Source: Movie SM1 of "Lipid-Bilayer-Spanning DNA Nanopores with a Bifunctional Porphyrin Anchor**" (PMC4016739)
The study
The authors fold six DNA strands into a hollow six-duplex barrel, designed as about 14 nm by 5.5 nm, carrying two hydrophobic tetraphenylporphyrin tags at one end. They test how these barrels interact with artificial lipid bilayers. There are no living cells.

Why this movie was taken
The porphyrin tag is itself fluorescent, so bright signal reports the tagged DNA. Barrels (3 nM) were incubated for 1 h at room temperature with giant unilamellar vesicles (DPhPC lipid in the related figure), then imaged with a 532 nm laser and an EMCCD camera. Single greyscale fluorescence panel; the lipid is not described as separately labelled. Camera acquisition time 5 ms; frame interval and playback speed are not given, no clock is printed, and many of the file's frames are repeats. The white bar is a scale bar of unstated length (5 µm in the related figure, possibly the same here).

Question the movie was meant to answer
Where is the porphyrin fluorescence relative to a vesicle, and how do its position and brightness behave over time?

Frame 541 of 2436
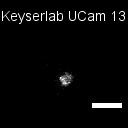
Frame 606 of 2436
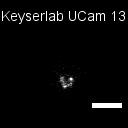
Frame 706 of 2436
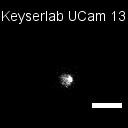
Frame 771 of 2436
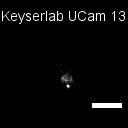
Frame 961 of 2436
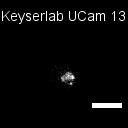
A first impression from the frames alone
Vesicle stays nearly still while the lower-rim site persists, then moves after that site is lost. Seen: the vesicle drifts by about half its diameter between frames 306 and 541, then holds nearly one place from about 600 to 1400, then moves quickly by more than half its diameter between about 1420 and 1475. The lower-rim concentration recurs over almost the same still period (771, 961, 1044, 1171, 1253, 1301) and has lost its prominence by about 1392, before the jump. Established: a free vesicle about 2 µm wide should keep diffusing, so a long pause between two excursions is not what simple Brownian motion usually gives. Inference: the lower site may be, or mark, a contact holding the vesicle, such as a sticky DNA-porphyrin cluster, a membrane tether or a small neighbouring vesicle, and its loss may have released the vesicle. The notes describe both facts but do not link them. This is one coincidence, and a burst of flow could explain the jump.

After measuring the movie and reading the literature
Vesicle moves in spells; patch link unproven
One drifting lipid vesicle alternates slow and fast spells, and a bright DNA-porphyrin patch on its rim fades just before one fast move, but the patch travels with the vesicle and returns during that move, so there is no good evidence that it was holding the vesicle.

The decisive tests cannot be run: there is no tracer, landmark, surface channel, frame interval or second vesicle. Everything below is one vesicle, one pause, one jump. The cause is therefore untested.

Seen: the vesicle moves in spells. It travels 10.8 px between frames 306 and 541, slows, then goes 8.0 px between 1416 and 1476. Mobility after removing linear drift is several-fold lower in the pause. Constant-diffusivity simulations never gave such contrast (0 of 400 at each of four values). But 'still' is too strong: the vesicle crept 6.3 px, half its diameter, during the pause, and slow spells also occur at about 1-150 and 1800-2150.

Also seen, and against my first reading: the bright rim patch does fade before the jump. Its excess over its flanks falls from 0.80 at 1281-1360 to 0.24 at 1361-1400 and 0.13 at 1401-1440, the last not distinguishable from zero. The first reader was right about this. Low patch contrast is also followed, one block later, by larger displacement (rho -0.26, matched by no circular shift), although only one of six leads tested shows it. Seven of the nine fastest blocks have below-median contrast.

What speaks against release of an anchor: the patch moves about 8 px in the laboratory frame over 721-1276, so it is not a fixed pin. It reappears at 1441-1480, while the vesicle is still moving, and is strong by 1721-1996; that this is the same patch is inferred from its angle. The vesicle was slow in the opening blocks with no patch contrast, and fast at 1451 and 1571 with ordinary contrast. Same-time correlation is nil. Overall brightness drops at the jump too, so turning or a focus shift could dim the patch.

The two early moves are nearly straight (0.91, 0.94), which suggests drift or flow. I put intermittent drift of a free or weakly hindered vesicle at 60%, an unseen contact or wall effect at 25%, and the visible patch as anchor at 9%.

Scale correction: Figure 3a's four spots match movie frame 1 within 0.4 px, making the movie bar about 10 um and the vesicle about 4.3 um wide if the figure's bar is right. The first reader's 2 um was too small.

The paper's text, four figures and supplement do not discuss vesicle motion. The nearest opened paper shows DNA tethers slowing vesicles on a bilayer. What remains is one suggestive coincidence.

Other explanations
1. Rim patch is the anchor and its loss releases the vesicle (about 9%, raised after). For: fade at 1361-1440, lead-one-block correlation, 7 of 9 fastest blocks below median contrast. Against: the patch travels about 8 px in the lab frame while supposedly anchoring, returns mid-jump, and slow motion occurs without it; same-time correlation is nil (rho -0.05; -0.06). One event.

2. Transient hindrance by an unseen contact or by a changing gap to a wall (about 25%). For: low detrended mobility in the pause. Against: half-diameter creep during the pause. Not testable here.

3. Constant-D Brownian motion only (about 3%). Against: 0 of 400 simulations at each D.

4. Tracking or compression artefact (about 3%). Against: three estimators agree; moves of 8-11 px far exceed localisation noise (variance up to about 0.4 px2).

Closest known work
Nearest: PMC8517973 (passages opened). Nanovesicles tethered to a lipid bilayer by DNA-cholesterol move more slowly with more tethers. Same: DNA contacts can set vesicle mobility. Differs: deliberate tethers, imposed flow, nanovesicles. What is left as new here is only one untethered GUV moving in spells with a patch fade before one jump; cause unproven.

PMC5906680 (passages opened): cholesterol DNA nanopores cluster dynamically and become mostly immobile in polymer-supported membranes. Differs: pores, not a vesicle, are tracked.

PMC4354032 (passages opened): GUVs adhering by DNA linkers form bright patches; images re-centred for 'thermal drift and Brownian motion'. Differs: complementary linkers, vesicle pairs.

PMC4016739 (source, opened): same movie, vesicle motion not discussed.

PMC10883059 (search opening only): simulated vesicle adhesion to substrates.

Seven searches, open-access titles and abstracts only.

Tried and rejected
- My own first claim that the patch was not lost before the jump: rejected by; it fades at 1361-1440 and then returns. The block maximum of a check always returns a position, so its angle at 1361-1436 was not evidence of a patch.
- Fixed lower-sector brightness against sliding D: r -0.16, 24% of shifts as low. Patch contrast against block displacement: rho -0.05, p 0.80.
- Six lead times: one stands out (lead 1, rho -0.26), five do not. Uncorrected for six tries; one vesicle.
- Short-lag covariance D: dominated by flicker.
- Landmarks for stage motion: none usable found by the code.
- Absolute Brownian test: Stokes gives about 0.10 um2/s for a 4.3 um sphere in water, but the time between views is unknown.
- Brightness against x: r -0.66, so brightness depends on place, focus or time.

